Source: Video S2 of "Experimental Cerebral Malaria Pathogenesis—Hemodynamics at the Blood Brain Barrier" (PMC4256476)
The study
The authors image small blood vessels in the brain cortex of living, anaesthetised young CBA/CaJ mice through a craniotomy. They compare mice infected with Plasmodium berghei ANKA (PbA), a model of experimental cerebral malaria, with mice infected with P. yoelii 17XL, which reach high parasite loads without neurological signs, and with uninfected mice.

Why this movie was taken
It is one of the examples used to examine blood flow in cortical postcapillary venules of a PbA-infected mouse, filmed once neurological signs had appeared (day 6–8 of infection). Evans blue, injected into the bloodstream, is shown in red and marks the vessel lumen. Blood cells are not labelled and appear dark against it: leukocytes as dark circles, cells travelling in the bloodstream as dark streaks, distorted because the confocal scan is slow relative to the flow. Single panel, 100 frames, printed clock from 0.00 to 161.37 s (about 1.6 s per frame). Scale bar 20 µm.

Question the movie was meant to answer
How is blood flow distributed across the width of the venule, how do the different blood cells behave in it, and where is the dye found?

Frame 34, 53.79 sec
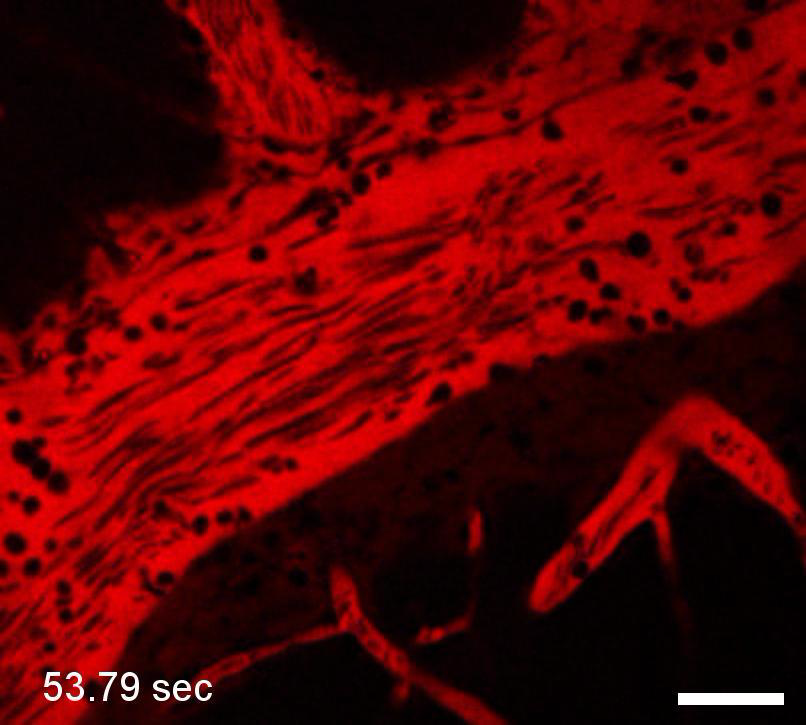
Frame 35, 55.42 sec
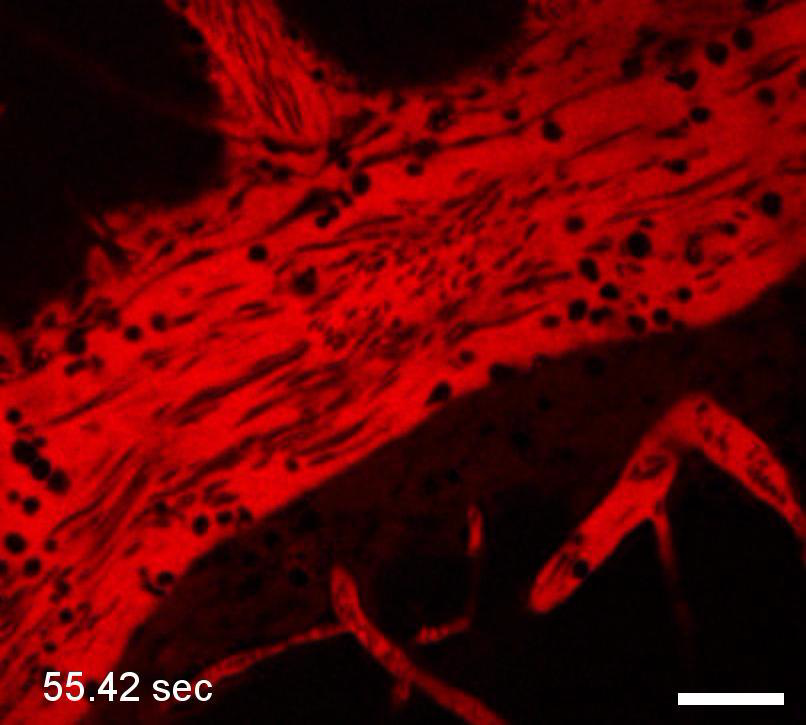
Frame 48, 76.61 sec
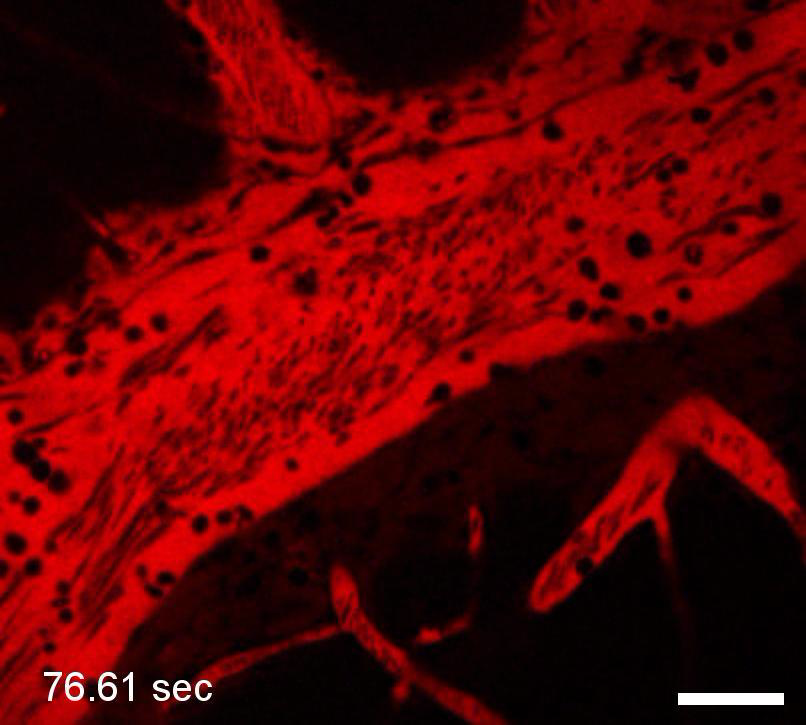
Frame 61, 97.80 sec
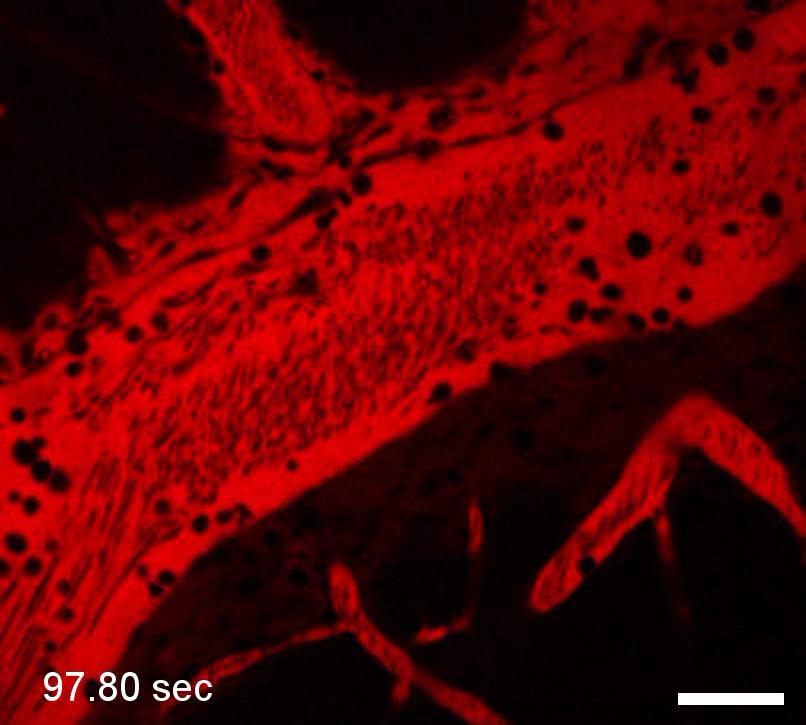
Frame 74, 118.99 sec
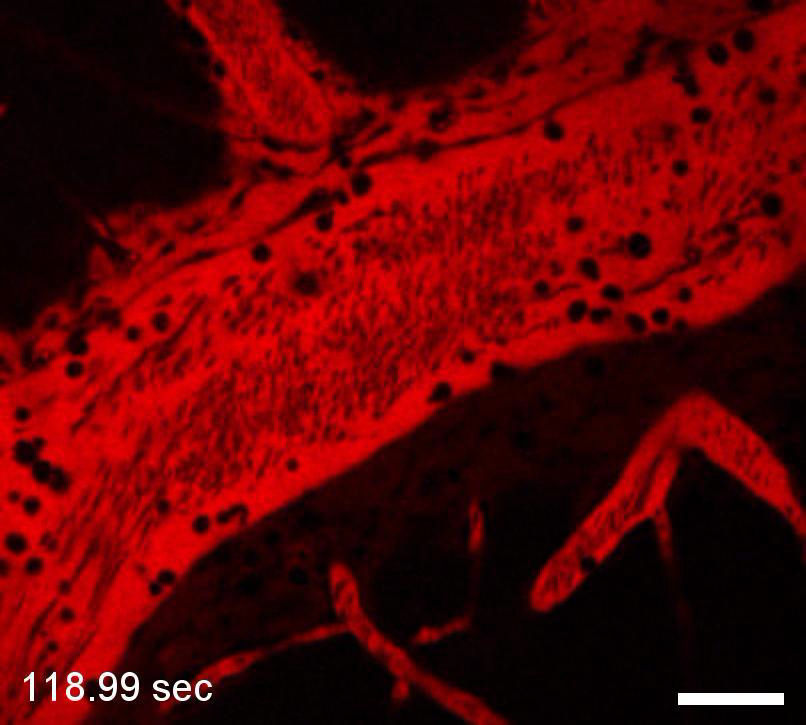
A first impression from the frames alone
Blood flow changes state in mid-movie and stays changed, with no change in venule width. Seen: long axial red-cell streaks dominate until about 60 s. Short, closely packed profiles, many lying across the flow axis, then spread through the core between about 63 and 98 s and persist to the end. Streaks in the side branch also shorten, while the venule's walls keep their spacing. Inference: cells now outrun the slow scan, so flow has probably accelerated and the cause lies outside this segment. Candidates are arteriolar dilation, rising pressure, lightening anaesthesia, relief of an obstruction elsewhere, or a response to prolonged illumination. In a sick PbA-infected mouse, a rise sustained for over a minute could mean unstable perfusion control. Small focal drift is a rival.

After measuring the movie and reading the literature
Brain vein's blood flow changes partway through filming
In one film of one mouse with cerebral malaria, the shapes of passing blood cells change in a white-cell-lined brain vein and two neighbouring vessels around 70 seconds in and stay changed, most likely because blood in the vein sped up while the vein and its working channel kept their width.

The change is real in the pixels. For the first 50 s, red cells in the venule core appear as long streaks along the vessel. From about 54 s they shorten, and by about 90 s the core is filled with short, dense profiles that persist to the end, although the upper margin partly reverts. Three of three scorable vessels change: the venule at four sites, its side branch and the fork. Midpoints lie between 62 and 73 s; the fork may lead by about 10 s, so simultaneity is approximate. The image does not drift and the venule keeps its width.

Speed itself could not be tested: there is no line scan and no record of scan direction. Texture alone misleads, because a cell moving with the scan looks longest near the scan's own speed and shrinks again once it outruns it, as worked out for line scans. Late profiles share the image vertical in differently oriented vessels, like the fast arteriole in Video S3, so the scanner sets their direction. In a simulation at the venule's angle, the late texture appears only with the slow scan along x and cells about three or more times faster than its advance; a vertical slow scan gave none at the speeds tested. At one cross-section the late core is vertical and the upper edge still axial, though the lower edge is only partly so. Covariance along shared x is modest and limited to the transition.

Against this, the direct shear estimate falls instead of rising, most strongly in the side branch. Simulation explains that for the venule; the side branch and fork were not simulated. I put acceleration at about 80% for the venule and 65% for all three vessels. The size, at least twofold, is an estimate.

Cause is untested. Change in several vessels suggests an upstream, systemic or shared-outlet origin; dilation, pressure, anaesthesia, breathing and illumination cannot be separated. The band used by red cells stayed within about 6% of its width, so flow appears to have changed without a change in the local narrowing the paper emphasises.

A disease-specific reading is unsupported. None of four other movies shows a sustained switch, including the other infected venule, and the uninfected Video S5 shows a smaller reversible change.

The source paper does not mention the change in the passages read; Figure S2A shows only the early state and S2B merges time. The same laboratory earlier described an abrupt velocity rise in one branch in another infection. This is a new case of a known kind, in one mouse.

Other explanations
(a) Flow slowed, with a vertical slow scan axis: about 12%. For: the falling shear estimate and the laboratory's earlier rule that faster cells go from ovals to narrow streaks. Against: no tested speed in that geometry gives the late venule texture, slow cells should not share one image direction in differently oriented vessels, and the core, not the edge, moves furthest from the streaked state.

(b) Focus drift: about 4%. For: sharpness falls 5%. Against: the fall is gradual and continues through the plateau, and it does not explain profile rotation.

(c) Scanner-setting change or splice: about 4%. Against: a 35-40 s ramp, unchanged static geometry, and edges and core changing differently.

(d) Local release of a plug in this venule: about 15% given acceleration. Against: the side branch and fork change too, although not exactly together. A shared outlet is not excluded.

(e) Upstream dilation, blood pressure, lightening anaesthesia, breathing or illumination: indistinguishable here. Fork width fell 40.8 to 39.0 px and fork-arm width rose 48.5 to 51.8 px, late and gradually; neither steps with the switch.

(f) Disease-specific unstable perfusion: unsupported. 1 of 2 PbA venule movies switched, and the uninfected S5 also fluctuated.

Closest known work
PMC3486917 (opened; same laboratory, 2012): nearest. Its Figure S1/Video S2 legend says velocity in one branch 'increases abruptly' shortly before the end of a sequence in a P. yoelii-infected mouse, read from streak shape. Same: mid-movie speed-up read from scan distortion. Left as new: a gradual, sustained change in three vessels of a PbA-infected mouse, with streaks becoming short and scanner-aligned and the red-cell band unchanged.

PMC6610068 (opened): theory of red-cell apparent size under scanning. Same principle, but for line scans, not raster frames.

PMC6754365 (opened): cerebral blood flow is low in experimental cerebral malaria and rises over 60 min after L-arginine or Ozagrel; saline mice rose by a median 5.0%. Slower, tissue-averaged and drug-driven.

PMC3118350 (opened): adherent leukocytes raise venular resistance mainly in 30-40 um vessels, with minor effect at 40-50 um. Steady comparison, not a change in time.

PMC4222339 (opened): venous efflux model; no flow change in time in passages read.

PMC10944460 (abstract opening only): reduced flow in large draining veins.

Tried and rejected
Line-noise and static-edge jitter tests for the scan axis were inconclusive. Direct velocity from the structure tensor gave inconsistent magnitudes, and its shear term fell; reported as evidence against. A side-branch width drop (92.7 to 80 px) came from a line reaching outside the lumen. Narrowing of the red-cell band was sought and not found. Fork arm and capillary were too weak to time. The output of the second cross-section was cut off before its late values, so only one section counts.

